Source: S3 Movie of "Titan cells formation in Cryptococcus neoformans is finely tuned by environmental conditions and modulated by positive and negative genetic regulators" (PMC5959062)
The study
The authors set up culture conditions meant to yield titan cells (defined here as yeast with a cell body wider than 10 µm; typical cells are 10 µm or less) outside the host, and test environmental and genetic factors that might influence them.

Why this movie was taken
It is part of the description of how the yeast population changes over time in culture. Live yeast of the clinical isolate AD2-06a (from the cerebrospinal fluid of a patient with HIV) were placed in minimal medium at 32°C, in a dish coated with the anti-capsule antibody E1 to anchor the cells by their capsule. Single panel, greyscale phase-contrast (transmitted light) on a Nikon Biostation; no fluorescent marker. One image every 5 min. The printed clock (read as h:min) runs from 00:00 to 18:25; the caption says 24 h, but the methods say 18 h. White bar 10 µm.

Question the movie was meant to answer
How do the size and budding of individual yeast cells behave over time in this medium, and where do any large cells come from?

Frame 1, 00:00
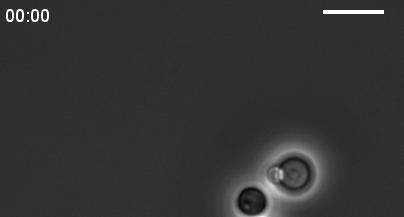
*Cryptococcus neoformans* is a round, budding yeast. A plasma membrane surrounds its cytoplasm, a chitin- and glucan-rich wall resists turgor, and a polysaccharide capsule covers the wall. Here antibody E1 holds that capsule to the dish, so individual cells can be followed. The capsule itself is nearly invisible in phase contrast, and the bright halo is optical, so it does not measure capsule thickness.

Normally a mother cell grows a bud from one site, sends a nucleus into it and separates from it, while changing little in size herself. From other work, titan cells are typically polyploid, which suggests that growth and DNA replication continue without matching division. Minimal medium limits nutrients and may shift that balance. The movie tests whether large cells arise when existing yeast swell or when new daughters keep growing.

At the start, two cells lie close together, both well within the typical range: bodies of roughly 6 µm and 5 µm, so neither is a titan. The larger carries a small body of about 2.5 µm on its side, probably a bud, with a refractile junction that could be the neck. One frame cannot show whether it is growing, stalled or merely attached. The smaller cell is phase-dark and shows no clear bud. The rest of the field is empty, so later cells must be born here or drift in.

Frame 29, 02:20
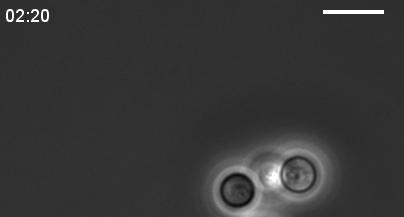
The larger cell is budding: the small body on its side grew steadily, which settles the earlier doubt. It widened from about 2.5 µm to nearly 4 µm by 01:10 while the mother stayed near 6 µm. Growth is therefore going into the daughter, as in an ordinary yeast cycle, where secretory vesicles carry membrane and wall-building enzymes to the bud. After 01:35 the bud blurs, probably because it is tilting out of focus, so its final size (perhaps 4–5 µm) and whether it has separated are uncertain. Over the last 45 minutes the mother begins to widen slightly herself, to just over 6 µm.

The unbudded neighbour also enlarged, from about 5 to nearly 6 µm. Being unbudded does not show its cycle stage: it could be in G1, or in the unbudded, already replicated G2 state found in nutrient-starved *C. neoformans* (PMC8510536). It moved roughly 2 µm farther from the mother as the bud filled the space between them. The bud and its new capsule may have pushed it, so the antibody anchoring evidently allows some movement. Neither original cell is near titan size.

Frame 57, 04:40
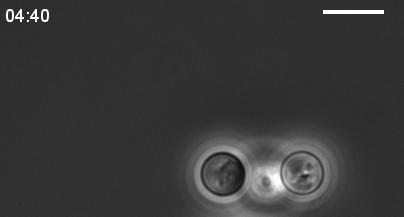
Both original cells are now enlarging without making a visible new bud. The unbudded neighbour widens steadily from about 5.7 to 7.3 µm and overtakes the mother, roughly doubling its volume if spherical. The mother grows from about 6.1 to 7.1 µm, so the growth that earlier went into her daughter is now also enlarging her own body. Both stay round with sharp outlines, suggesting that wall is being added over the whole surface rather than at one bud site. Underneath, bud initiation is probably delayed while biosynthesis continues; phase contrast cannot show whether DNA is also replicating.

The mother's interior becomes more uneven, possibly as vacuoles or storage granules reorganise. Her daughter remains beside her, too far out of focus to size or to judge separation. The neighbour has shifted about 3.5 µm, perhaps pushed by the enlarging bodies and capsules. Existing cells are therefore swelling, but neither has passed 10 µm.

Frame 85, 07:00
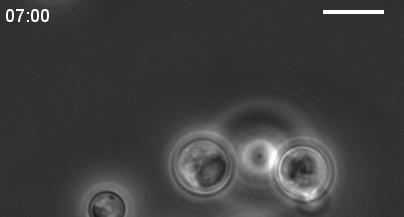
Both original cells keep swelling isotropically. The neighbour widens from about 7.3 to 8.7 µm and the mother from about 7.1 to 8.3 µm, each a volume gain of roughly 60–70% if spherical, though softer focus makes these values approximate. Both are still below the titan cutoff.

The neighbour is also reorganising its interior: from about 05:25 a smooth, rounded compartment becomes distinct, and by 06:15 it spans over half the cell's width. It is probably a vacuole, which would let the cell gain volume with proportionally less new cytoplasm. In another titan-inducing medium, many enlarging cells also formed one large vesicle (PMC5959073). The mother instead gathers irregular dark material centrally. Late on, she shows a bright patch and a faint protrusion at her lower edge, possibly a new bud.

Her out-of-focus daughter shifts about 4 µm between the two, still impossible to size. A roughly 6 µm yeast enters from outside the field, so it was not seen being born here. From 06:45 to 06:55 a yeast of about 7 µm carrying a bud of about 4 µm also drifts through unanchored. Cells of ordinary size are therefore budding elsewhere in this dish while these two swell.

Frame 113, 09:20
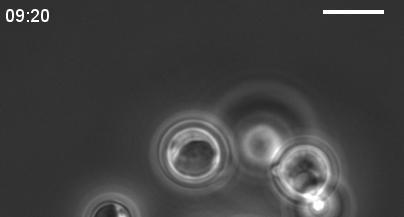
The two original cells now diverge. The mother is probably budding again: the faint protrusion on her lower edge becomes a rounded, out-of-focus body whose bright refractile spot moves outward, while her own width stays near 8.3 µm. New wall and membrane are therefore probably going into a daughter again, which would mean that her hours of swelling delayed budding without ending it. From about 08:55 she also shows a small point on the side facing her first daughter, perhaps a second bud site or an old neck scar.

The neighbour keeps swelling without a visible bud, but more slowly, to roughly 9 µm; defocused edges prevent calling it a titan. Its probable vacuole fluctuates in outline but ends larger, about 4.5 to 6.5 µm across, so much of its volume is probably sap held under turgor, with cytoplasm pressed to one side. It has moved about 2.5 µm farther from the mother. The newcomer, now partly out of view, also shows a larger dark compartment, probably a vacuole.

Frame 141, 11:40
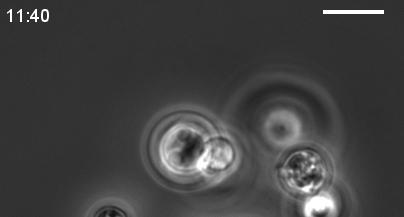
The two original cells now meet opposite fates: the neighbour, which had only been swelling, buds, while the mother abruptly collapses. The neighbour's bud first shows at about 09:35, on the side facing the other cells, and grows to a sharply outlined body of about 5 µm by 11:40. Its own body shows no clear further widening beyond about 9 µm, so growth has probably been redirected from the whole wall to one bud site. Its single large vacuole loses its smooth outline, and dark material gathers toward the neck from 11:15, perhaps as vacuole and cytoplasm are passed to the bud.

The mother's contents break up between 09:25 and 09:40 into sharply bounded pockets and bright granules, and her body shrinks by roughly 1 µm. From about 10:05 the granules barely move, while the neighbour's interior keeps rearranging. Sudden volume loss followed by a frozen interior suggests that she died, perhaps as her vacuole or membrane failed; severe stress arrest remains possible without a viability marker. Her second bud takes on a bright outline about 5 µm across by 10:00 and then stops enlarging. Her side point does not grow either, so it could be a scar or a bud that stalled with her. Her first daughter slides around her, suggesting it has separated. In the neighbour, swelling only postponed division, and no titan is confirmed.

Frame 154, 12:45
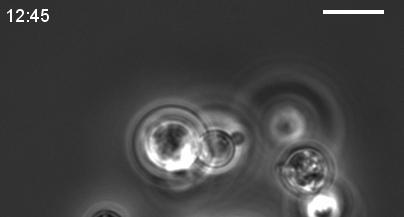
The neighbour's bud has become a producing cell itself. It widens from roughly 5.5 to 6 µm by about 12:00 and then stops enlarging, while a small dark point appears on its far side at 12:35 and becomes a rounded body of about 2 µm by 12:45. This is probably its own first bud, although such a rapid enlargement may partly reflect rotation into view. If so, the daughter has probably completed cytokinesis despite still touching its parent. It started budding at an ordinary size, about three hours after it first appeared, whereas its parent swelled for nearly ten hours before budding.

The parent stays near 9 µm, but its defocused edges still rule out a titan call. A refractile patch spreads along its lower side beside a blurred body, possibly a second bud, as the mother's refractile patch foreshadowed hers. Its interior remains dark and irregular, with no restored smooth vacuole. The original mother, her bud and first daughter change little. Growth therefore currently favours proliferation over giant cells.

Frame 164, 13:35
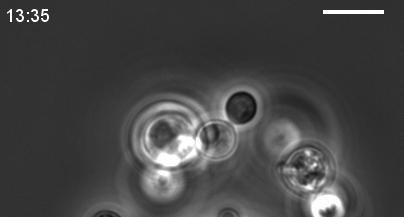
The neighbour's daughter is confirmed as a budding cell: the small body on her far side keeps growing in sharp focus, so rotation into view no longer explains it. It widens from about 2 to 4 µm by 13:00, then slows to about 5 µm by 13:20. Her own body stays near 6 to 6.5 µm, so growth is again going mainly into the bud.

The bud is phase-dark and therefore probably dense with cytoplasm, while she turns paler and a rounded internal compartment shifts about. She is probably exporting cytoplasm and becoming more vacuolar, though this compartment could also be the nucleus.

The neighbour's suspected second bud also emerges as a blurred body of perhaps 6 µm, poorly sized because of defocus. Refractile patches now lie beside both progeny, probably near their attachment sites. The enlarged cell is thus budding repeatedly, yielding progeny of ordinary size. A small round body also enters at the field's edge, its origin unseen. No titan is confirmed.

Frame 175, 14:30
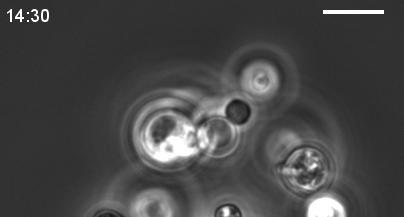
The neighbour's daughter completes one division and starts the next almost at once. By 13:45 her first bud has moved about 5 µm away, roughly 70 minutes after it first appeared, so cytokinesis and wall separation are complete. A new point already marks nearly the same site. It grows into a phase-dark bud, widening from about 2 µm at 14:00 to 3 µm at 14:10, then slowing to 4 µm by 14:30. Polarity and secretion machinery probably re-formed near the old neck, with little or no growth pause; she stays near 6.5 µm. Dark material inside her shifts and then fades as the bud fills, consistent with cytoplasm export. Her freed daughter drifts out of focus, so its brightening is not a physiological change.

The neighbour's second progeny probably buds while still beside its parent: a small blurred body appears on its far side at 14:10–14:15 and widens by 14:25. Between 14:25 and 14:30 this progeny shifts about 4 µm away, so it has probably been released. In that same five minutes the small cell at the field's edge changes from pale and even to dark with one bright patch, and shrinks from about 5 to 4 µm. This resembles the original mother's collapse, so it has probably died. The lineage is multiplying quickly at ordinary sizes, with no titan confirmed.

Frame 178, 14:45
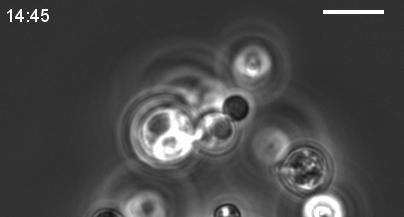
The neighbour's daughter is still filling her second bud, now more slowly: it widens only from about 4.0 to 4.3 µm in 15 minutes, while she stays near 6.5 µm. This deceleration resembles that of her first bud, so bud growth is probably ending and the work shifting toward nuclear division and septum building, neither of which is visible here. Inside her, a diffuse dark area resolves into a sharp, round compartment of about 3.5 µm on the bud side. It seems large for a nucleus in a cell this size, so a re-formed vacuole is likelier.

The enlarged parent's refractile patch now surrounds a darker centre, roughly 5 µm across overall. It could be another bud lying over the parent or an internal compartment. A second blurred structure appears above the parent and daughter, perhaps another bud or a displaced cell. The freed daughter drifts about 3 µm, opening its gap from the new bud. No cell visibly enlarges toward titan size.

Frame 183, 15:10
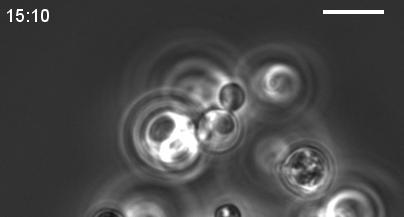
The neighbour's daughter has almost stopped enlarging her second bud, which now reorients and reorganises. Between 14:50 and 14:55 it swings abruptly, its centre ending about 1 µm farther from hers, while its size stays near 4.3 to 4.6 µm. A hinge-like turn at the neck would explain this better than growth. Septation may be loosening the joint, but the two still touch, so separation is unproven. In the same step the bud's uniform dark interior becomes paler and uneven, perhaps because a vacuole is forming, though tilt could contribute. She stays near 6.5 µm and keeps her rounded compartment.

The freed daughter also jumps about 3 µm in that step, probably pushed by the swinging bud or its capsule. The enlarged parent's bright-rimmed structure shifts roughly 1.5 µm toward the daughter while its other dark compartment barely moves, modestly favouring an overlying bud. The collapsed original mother's second bud moves about 4 µm aside by 15:10 while she stays fixed, so the two are no longer joined; its ring broadens, probably through defocus rather than growth. Her granules remain frozen, so an already weakened neck, rather than renewed activity in her, probably let go. No titan is confirmed.

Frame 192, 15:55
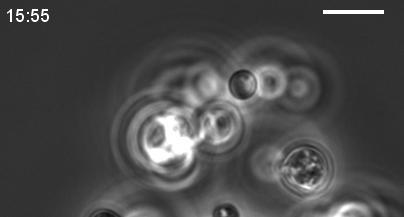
The neighbour's daughter now releases her second bud, confirming the loosening joint suspected earlier. The two still touch at 15:30, but a gap opens by 15:40 and their centres end about 7.4 µm apart, up from 5.9 µm. Septum and wall separation are therefore complete, roughly 95 minutes after this bud became measurable. The newborn rounds up and widens only slightly, to about 4.7 µm. Her mother blurs after release, so the apparent shrinking of her compartment is probably defocus; no third bud is clear.

Her first freed daughter abruptly resolves into two bodies by 15:20. Their centres then stay about 4.6 µm apart while the pair turns, so this is probably a budding cell previously stacked end-on, although two overlapping cells are possible. If so, a third generation is already proliferating.

The blurred body above also resolves into two at 15:55, perhaps again by tilting. The enlarged parent's refractile material keeps rearranging, and its edges remain too blurred to size. The original mother is unchanged. No titan is confirmed.

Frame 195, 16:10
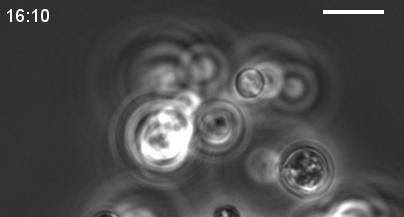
The enlarged parent is probably carrying another bud: the bright-rimmed structure that lay over it moves outward through 16:00 and emerges by 16:10 as a small, dark-centred body of about 3 µm at its edge. This favours an overlying bud over an internal compartment. The shift of roughly 4 µm in 15 minutes fits rotation of the joined cells better than growth alone, especially as the parent's refractile material rearranges at the same time. A fresh bud growing from the edge remains possible.

The two blurred bodies above shift outward, mainly by 16:00, and end about 7 µm apart, up from 5. They may have been pushed or tilted, or may be separating.

The daughter's newly released cell moves about 1 µm farther from her, supporting complete separation. It stays near 4.7 µm while its interior pales progressively. An out-of-focus neighbour now overlaps it and probably adds that brightness, so no change in its own contents need be assumed. The granular original mother is unchanged. No titan is confirmed.

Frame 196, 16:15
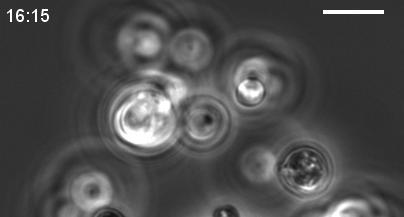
The budding cluster around the enlarged parent shifts abruptly within five minutes, too quickly for growth to explain. The parent moves roughly 4 µm and her daughter about 2.5 µm, while the two blurred bodies above are displaced outward about 4 to 6 µm. The granular original mother stays still, ruling out drift of the whole field. Crowding by buds and capsules probably strained the attachments until one gave way, letting this clone slide and turn.

The supposed 3 µm bud on the parent now shows as a broad crescent along her edge, so it is probably part of a larger body tucked beside or under her, and the earlier size was too small. The parent's apparent width, near 10 µm, includes her bright halo, so she still cannot be called a titan.

The daughter's latest progeny shifts about 1.4 µm, and the pair beside it swings to overlap it more. A roughly 6 µm body emerges at the lower edge, probably displaced into view.

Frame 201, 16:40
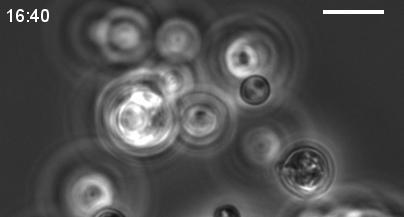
The clone is rearranging more than it is growing, mainly among cells out of focus and probably not held against the coated dish. The original mother's blurred first daughter slides steadily about 3 µm away from her while she stays still, so the two are evidently no longer joined. Her small side point stays put, which fits either a scar or a bud that stalled when she collapsed.

The freed pair swings off the daughter's newest progeny, its nearer member moving about 3 µm, and becomes nearly stacked again. As they part, this progeny's bright interior darkens at an unchanged 4.8 µm. Overlap therefore explains much of its late brightness.

The two blurred bodies above also move outward by about 3 µm, and the left one's side lobe becomes more distinct, probably a bud turning into view. Beside the enlarged parent, the tucked body emerges further, while a rounded compartment of about 4.5 µm sharpens over her, possibly a vacuole or another overlying bud. Her edge remains too blurred for a titan call.

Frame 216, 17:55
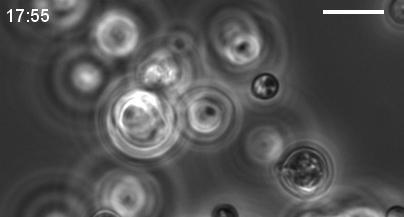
The daughter's newest progeny abruptly collapses rather than resting before its first bud. Between 16:55 and 17:00 its even grey interior turns dark with bright, sharply bounded granules and it shrinks by about 0.4 µm, to less than 5 µm. The new pattern then changes little, apart from slow shifts that turning or focus could explain, and no bud forms in over two hours after release. This resembles the original mother's collapse, so it probably died; an intact membrane or viability was not tested, and the cause is not visible. Small young cells are therefore affected as well as a swollen older one.

The enlarged parent's clone is probably shedding another cell. The crescent tucked against her bulges outward until 17:05, its outline breaks up by 17:20, and a separate blurred body lies beyond that edge from 17:30, although a cell rising from beneath her is possible. Between 17:45 and 17:50 the two bodies above jump about 7–8 µm aside, one partly leaving the field, too fast for growth. Released strain in a crowded, weakly anchored clump would explain this. A small dark body of about 2 µm is now visible by the cell above the parent, perhaps its bud.

The parent's clearer outline approaches 10 µm, but her halo still prevents a titan call. The original mother is unchanged. Several cells enter at the field's edges, their origins unseen.

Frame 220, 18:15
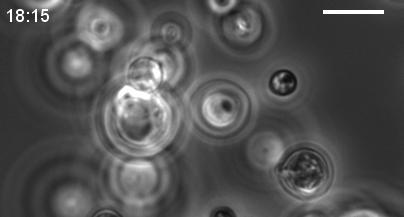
The enlarged parent probably has another ordinary-sized progeny at the edge nearest the cell above her. A round body resolves there by 18:00, and its outline widens from about 4.5 to nearly 6 µm by 18:15. That fits rapid bud growth, but it emerges from a patch that was already granular, so a cell rotating or rising into focus is equally possible. The parent's refractile material forms a flattened cap where they meet, and a dark region enlarges beneath it, perhaps a shifting vacuole. Her haloed edge still prevents a titan call.

Her daughter moves about 2 to 2.5 µm away from her, opening a gap that supports completed separation. The daughter's collapsed newest progeny is carried outward too, its granules fixed and its width still about 4.6 µm, so this movement is passive. The freed pair unstacks by 18:05 and then moves together with centres about 5 µm apart, strengthening the case for a budding cell still joined to its bud. The blurred cell below slides about 3 µm to meet the parent. The anchored original mother is unchanged, so the clone itself is rearranging.

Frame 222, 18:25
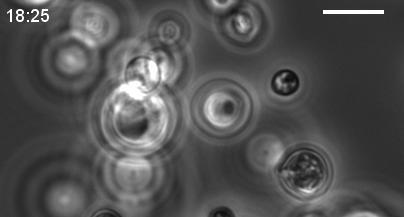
The progeny beside the enlarged parent has stopped widening, staying at about 5.6 µm. This could be the usual slowdown at the end of bud growth, but so sudden a stop also fits a cell that has finished rising into focus, weakening the case for rapid growth at 18:15. It and the parent move together by about 0.5 µm, so they may still be joined. Where they meet, the refractile cap thickens into a wedge, and the parent's dark region sharpens within a rounded compartment about 5 µm across, probably a vacuole, though tilt could contribute.

The clone keeps spreading: outer cells move 1–1.5 µm away, and the parent–daughter gap widens by about 1 µm, while the original mother stays still.

By the end of the movie, the largest cell is a founder that swelled from about 5 µm to near the 10 µm cutoff and then budded. Her measurable progeny stay ordinary-sized, and her halo leaves titan status unconfirmed.

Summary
*C. neoformans* can put new membrane and wall into a bud or over its whole surface, and this movie shows cells switching between the two. At 00:00, the mother (about 6 µm) was already budding, and her unbudded neighbour was about 5 µm. Both then swelled with no clear new bud, the mother to about 8.3 µm by 07:00 and the neighbour to roughly 9 µm by 09:20, about a sixfold gain in volume if spherical. The mother probably resumed budding around 07:00–09:20, but between 09:25 and 09:40 her contents suddenly broke up, she shrank and she probably died. The neighbour began budding at about 09:35.

Growth then shifted to proliferation. The neighbour's first daughter started her own bud at 12:35 while only 6–6.5 µm wide, released it by 13:45 and released a second by 15:40. The neighbour probably produced several more progeny. Two small cells also collapsed abruptly, at 14:30 and 17:00. From 16:15 the crowded clone slid and spread, while the original mother stayed in place with frozen granules. By 18:25 the neighbour approached 10 µm, while her measurable progeny remained ordinary-sized.

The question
The movie answers this partly. The largest cell came from an existing yeast that swelled for hours before budding (00:00, 09:20), not from a daughter that kept growing. Enlarging for hours and then budding again was also seen in another titan-inducing medium (PMC5959073). In the neighbour, swelling postponed budding without ending it: the enlarged founder made ordinary-sized progeny, and her first daughter budded repeatedly at about 6.5 µm (14:45, 16:15). The other swollen cell collapsed soon after starting a bud. Titan formation is not clearly shown, because the founder's halo and defocus leave her width uncertain around the 10 µm cutoff (18:25). Only two starting cells were followed, several cells entered from outside, and many progeny were blurred. The movie therefore cannot give titan frequency, show ploidy or exclude daughters becoming titans later or elsewhere.

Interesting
1. The swollen founder and her daughter timed budding differently. The founder took almost ten hours from the start of filming to bud, the daughter about three from her first appearance. Swelling may not be inherited, the founder may have been recovering from earlier culture, or conditions may have changed as cells multiplied. The timing is fairly certain for this one pair, the cause unknown. Tracking many pairs with a nuclear marker, under constant medium flow, would separate these.

2. Three cells collapsed within minutes. The original mother did so at 09:25–09:40, a small cell at the field's edge at 14:30, and the daughter's newest progeny at 17:00. Each became sharply patterned inside, shrank, and then changed very little. I am fairly confident of the collapse and moderately confident that it is death; the cause is unknown and could be nutrient stress, vacuole failure or light exposure. A viability dye, a vacuole dye and dishes imaged less often would test this.

3. A large compartment formed in the founder during swelling and lost its smooth outline around budding. Vacuole expansion may make enlargement cheaper. I am moderately confident it is a vacuole, but not that it drives growth. A vacuole-membrane dye, 3D imaging and vacuole mutants would test this.

